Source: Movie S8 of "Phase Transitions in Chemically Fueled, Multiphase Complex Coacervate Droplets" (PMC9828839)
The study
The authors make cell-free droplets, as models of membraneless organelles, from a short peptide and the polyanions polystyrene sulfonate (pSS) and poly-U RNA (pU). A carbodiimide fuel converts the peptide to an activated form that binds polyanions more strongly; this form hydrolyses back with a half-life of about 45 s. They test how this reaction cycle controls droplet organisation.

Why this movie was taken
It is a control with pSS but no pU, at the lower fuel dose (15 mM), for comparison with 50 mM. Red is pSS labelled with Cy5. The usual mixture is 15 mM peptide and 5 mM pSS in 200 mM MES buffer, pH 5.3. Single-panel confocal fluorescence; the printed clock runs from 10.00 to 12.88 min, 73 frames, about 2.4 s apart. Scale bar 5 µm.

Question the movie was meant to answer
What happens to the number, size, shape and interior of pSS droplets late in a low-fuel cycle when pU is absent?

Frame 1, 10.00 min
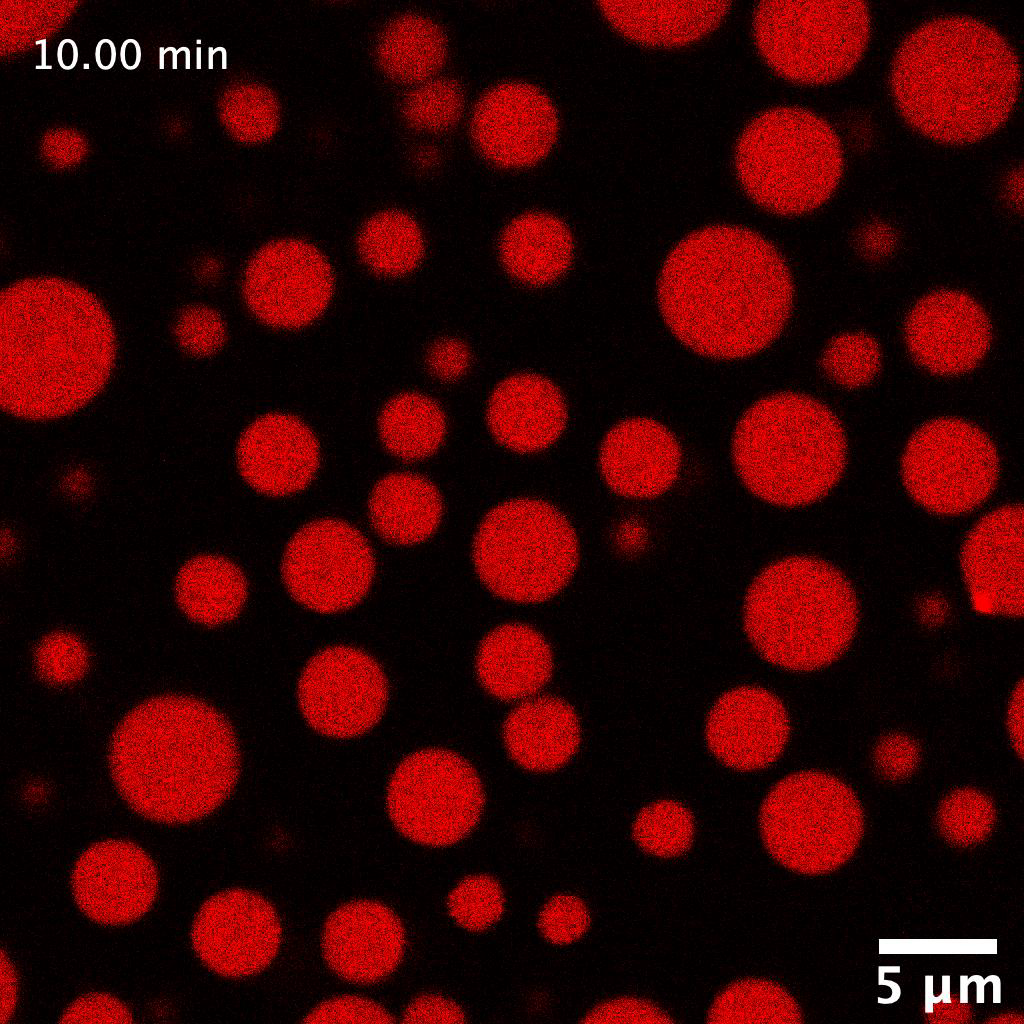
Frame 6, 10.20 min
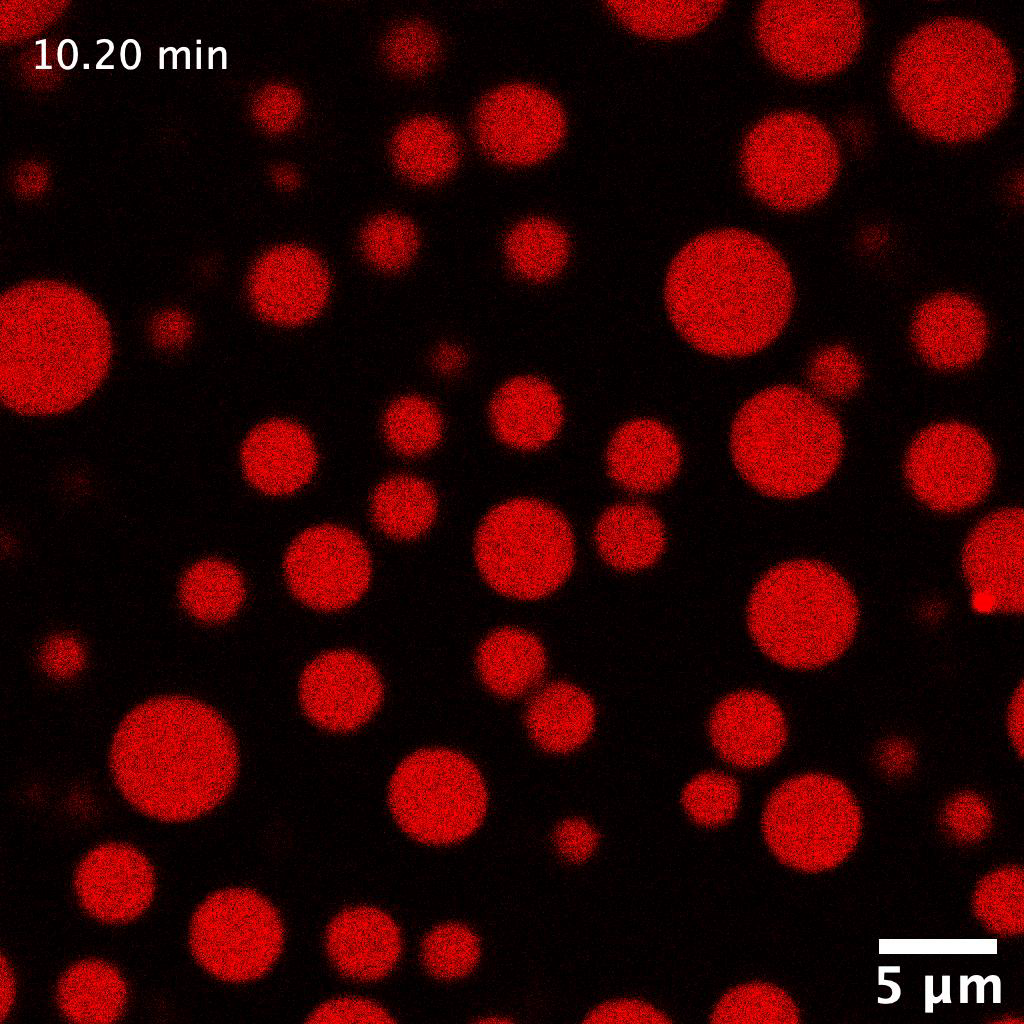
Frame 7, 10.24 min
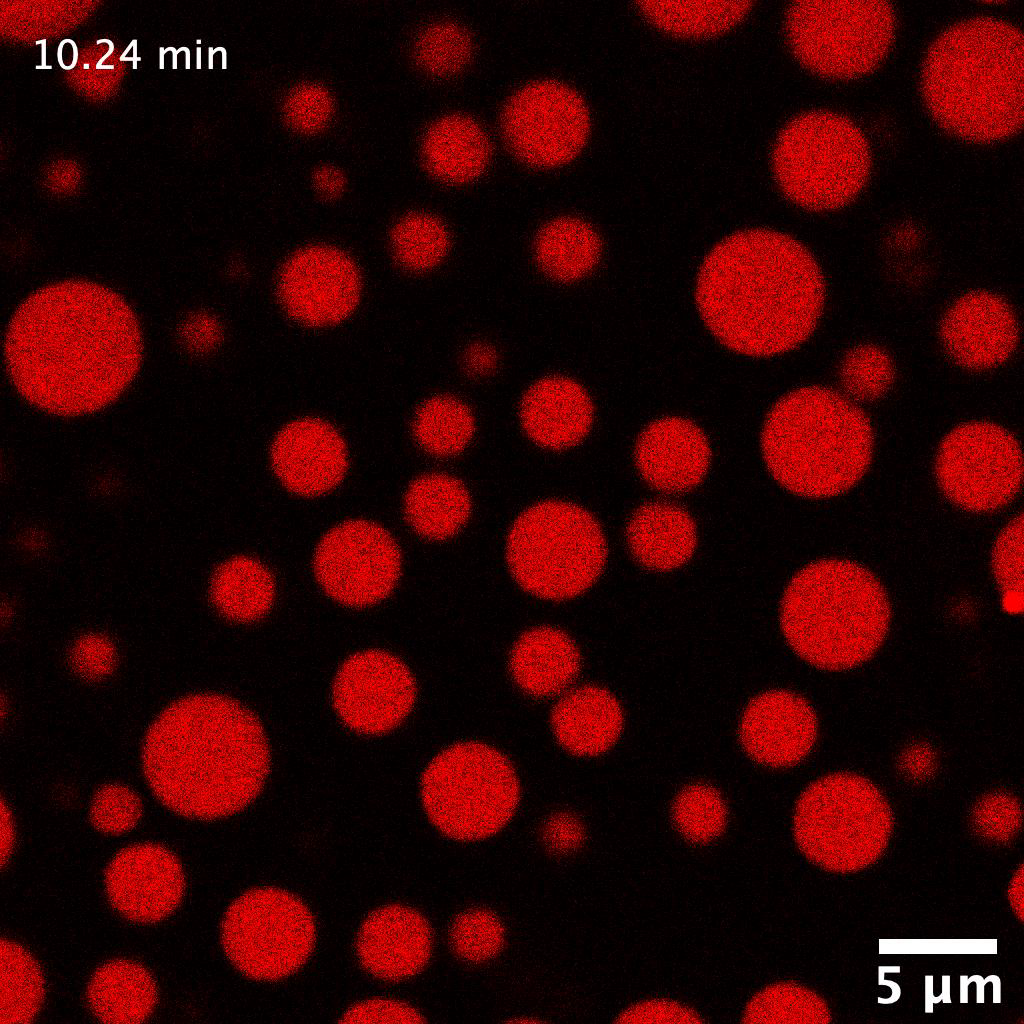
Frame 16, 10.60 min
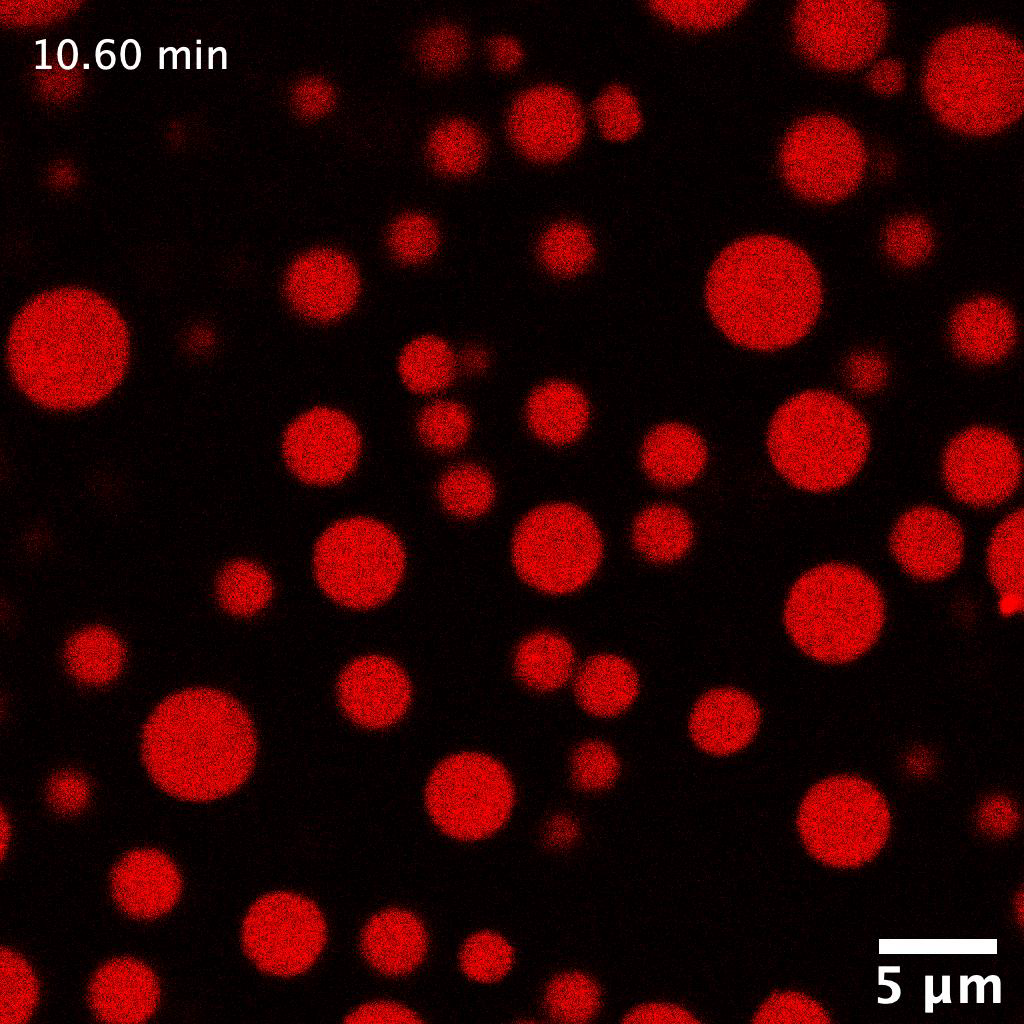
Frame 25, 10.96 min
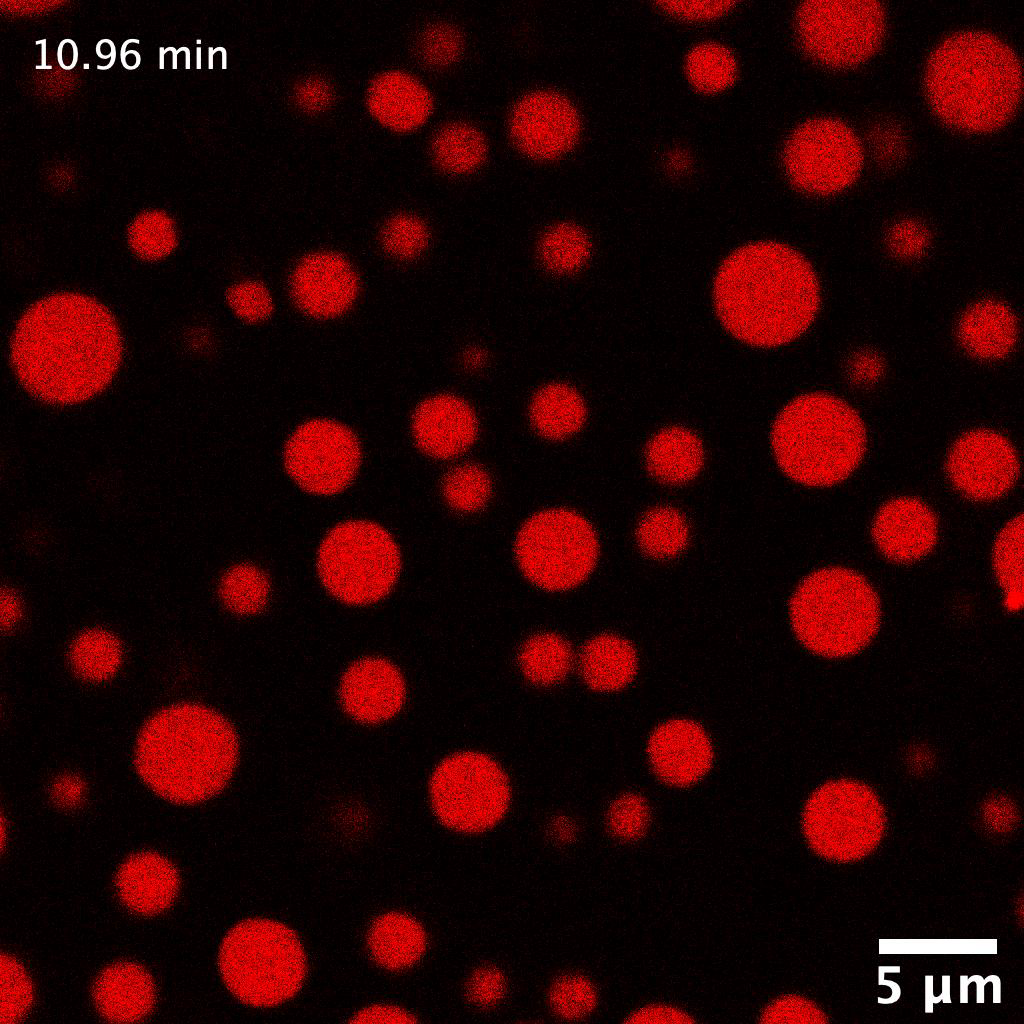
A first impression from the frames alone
A droplet moves around its neighbour for over 75 s, staying close to contact distance without fusing. Seen: the mobile droplet moves back and forth through roughly 80-90° around the stationary one from 10.00 to 11.2 min. By eye from the sheets, the centre-to-centre distance goes from about 28 to 23 pixels, roughly following the shrinking radii, so the gap stays near zero. The mobile droplet then takes part in a fusion with a third droplet. The product stays beside the same stationary droplet and appears to merge with it only at about 11.9 min. Known: a free micron-sized droplet should diffuse several µm away in this time, and bare liquid droplets usually coalesce soon after true contact. Inference: the pair may be held by a weak attraction while a thin solution film or charged surface blocks merging, giving an adhesive but non-coalescing contact that can slide. The notes attribute the delay to a depth offset. That explains missing contact, but not why the partner stays so close for so long.

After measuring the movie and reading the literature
Dissolving droplet circles its neighbour without visibly merging
In one movie, two shrinking liquid droplets each stay close beside a stationary neighbour for over 100 seconds, wandering around its edge at a nearly fixed distance without leaving or visibly merging.

Two droplets that meet usually merge or drift apart. In this movie 2 pairs, involving 3 of 15 mobile tracks, do neither for over 100 s. What holds them is not tested: there is no z-stack, no salt or coating comparison, and contact is not resolved.

In the flagged pair a mobile droplet wanders through 93° around a stationary one for 77 s. Tangential steps are 10.7 px but radial steps only 1.1 px, while the distance falls from 3.3 to 2.4 µm as both shrink, with 41 nm scatter. In 76 other mobile-stationary pairs, mostly not touching, the radial-to-tangential ratio centres on 0.95, against 0.10 here. None of 20,000 Brownian runs per setting stayed so close. One near-contact pair was not bound.

The first reader missed a second pair at upper right, bound for 106 s and still two bodies in the last frame (radial 1.2, tangential 7.6 px). It had no Brownian simulation of its own. The first pair also outlasts the report: after fusing with a third droplet the product keeps the same partner, still resolved at frame 48. The reported merger at 11.9 min is uncertain, since the image becomes one dim, blurred body with a later shifting bright spot, and the droplet stays within 1.1 µm of the site.

The mobile droplet is able to merge: it fused with a third within about two frames. Three other fusions followed roughly 3, 3 and 7 frames near contact, so short delays are ordinary here and these pairs may be the long tail. The best reading is a short-range attraction of about 8-10 kT by a first-passage estimate, plus a barrier to merging. Against it, the in-plane gap grows in the first pair and is open by 5-14 px in most of the second; a depth offset could cause this, but a hidden strand or bridge remains possible. A long-range chemical pull alone would need drift near 1 µm/s, about five times the fastest mean drift seen.

The paper cites this movie only for absent vacuoles. Figures 2, 3 and 4 and the supplement passages read do not treat such pairs; Figure 1 was not opened. The nearest opened paper has active condensates that attract and then coalesce. What is left as new is a circling, unmerged pair in this system; sticky, unmerged droplets are familiar from emulsions. Five other movies were viewed but not tracked.

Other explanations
1. Microscopic bridge, about 25%: thin neck, PVA strand or tether below resolution or below the focal plane. For: the droplet stays near the site after frame 49 and contact is unresolved. Against: distance shrinks with droplet size, and a liquid neck should grow, as other fusions finish in seconds.
2. Long-range chemical attraction between dissolving droplets as sole cause, about 8%. The 41 nm spread at D 0.045 needs inward drift near 1 µm/s (arithmetic); mean drifts of other mobile droplets are at most 0.2 µm/s. PMC11082165 saw no swimming below 25 µm radius.
3. Depth offset alone, about 6%. It explains missing overlap, not the fixed radial distance. An offset is probably present too.
4. Flow or gravity pressing the droplet on an obstacle, about 3%; a 93° wander without radial loosening speaks against.
5. Free diffusion lingering by chance, under 1% for pair 1; not simulated for pair 2.
6. Tracking, drift or bleaching artefact, under 1%; neighbouring pairs analysed alike are isotropic.

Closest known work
PMC11082165 (opened, passages) is nearest: active BSA condensates attract one another and coalesce on non-wetting gel. Same: attraction between active condensates near a surface. Differs: long-range, droplets over 25 µm radius, ends in coalescence. Left as new: a tight, freely circling, unmerged pair of micron-sized fuel-driven droplets.
PMC9400878 (opened, passages): related fuel-driven droplets; fusion and decay, slower fusion at high fuel; no such pairs in the passages read.
PMC13485242 (opened, passages): some peptides give incompletely fused aggregates and fibres; not mobile pairs.
PMC11053090 (opened; only its abstract was informative): surface charge and stability against coalescence; possible mechanism.
PMC11788481 (abstract only): simulated arrest of condensate fusion. PMC13725418 (abstract only): oil droplets glued without merging by protein particles.
Adhesive, freely jointed emulsion droplets are recalled from general knowledge; the search did not return such a paper.

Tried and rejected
Langevin well simulation gave zero survival everywhere because the time step was too coarse for the well; replaced by a first-passage integral. Two-disc fits after frame 49 are degenerate. The radius-jump fusion list contains segmentation errors, and in the montage rows C and F show the same event while B and E show no fusion, so only 3 events (A, C, D) are counted. The in-plane gap was not taken as a film thickness, because of blur and depth offset. The 76-pair control leaves out tracks 35 and 75 after frame 48, and is mostly pairs not in contact.

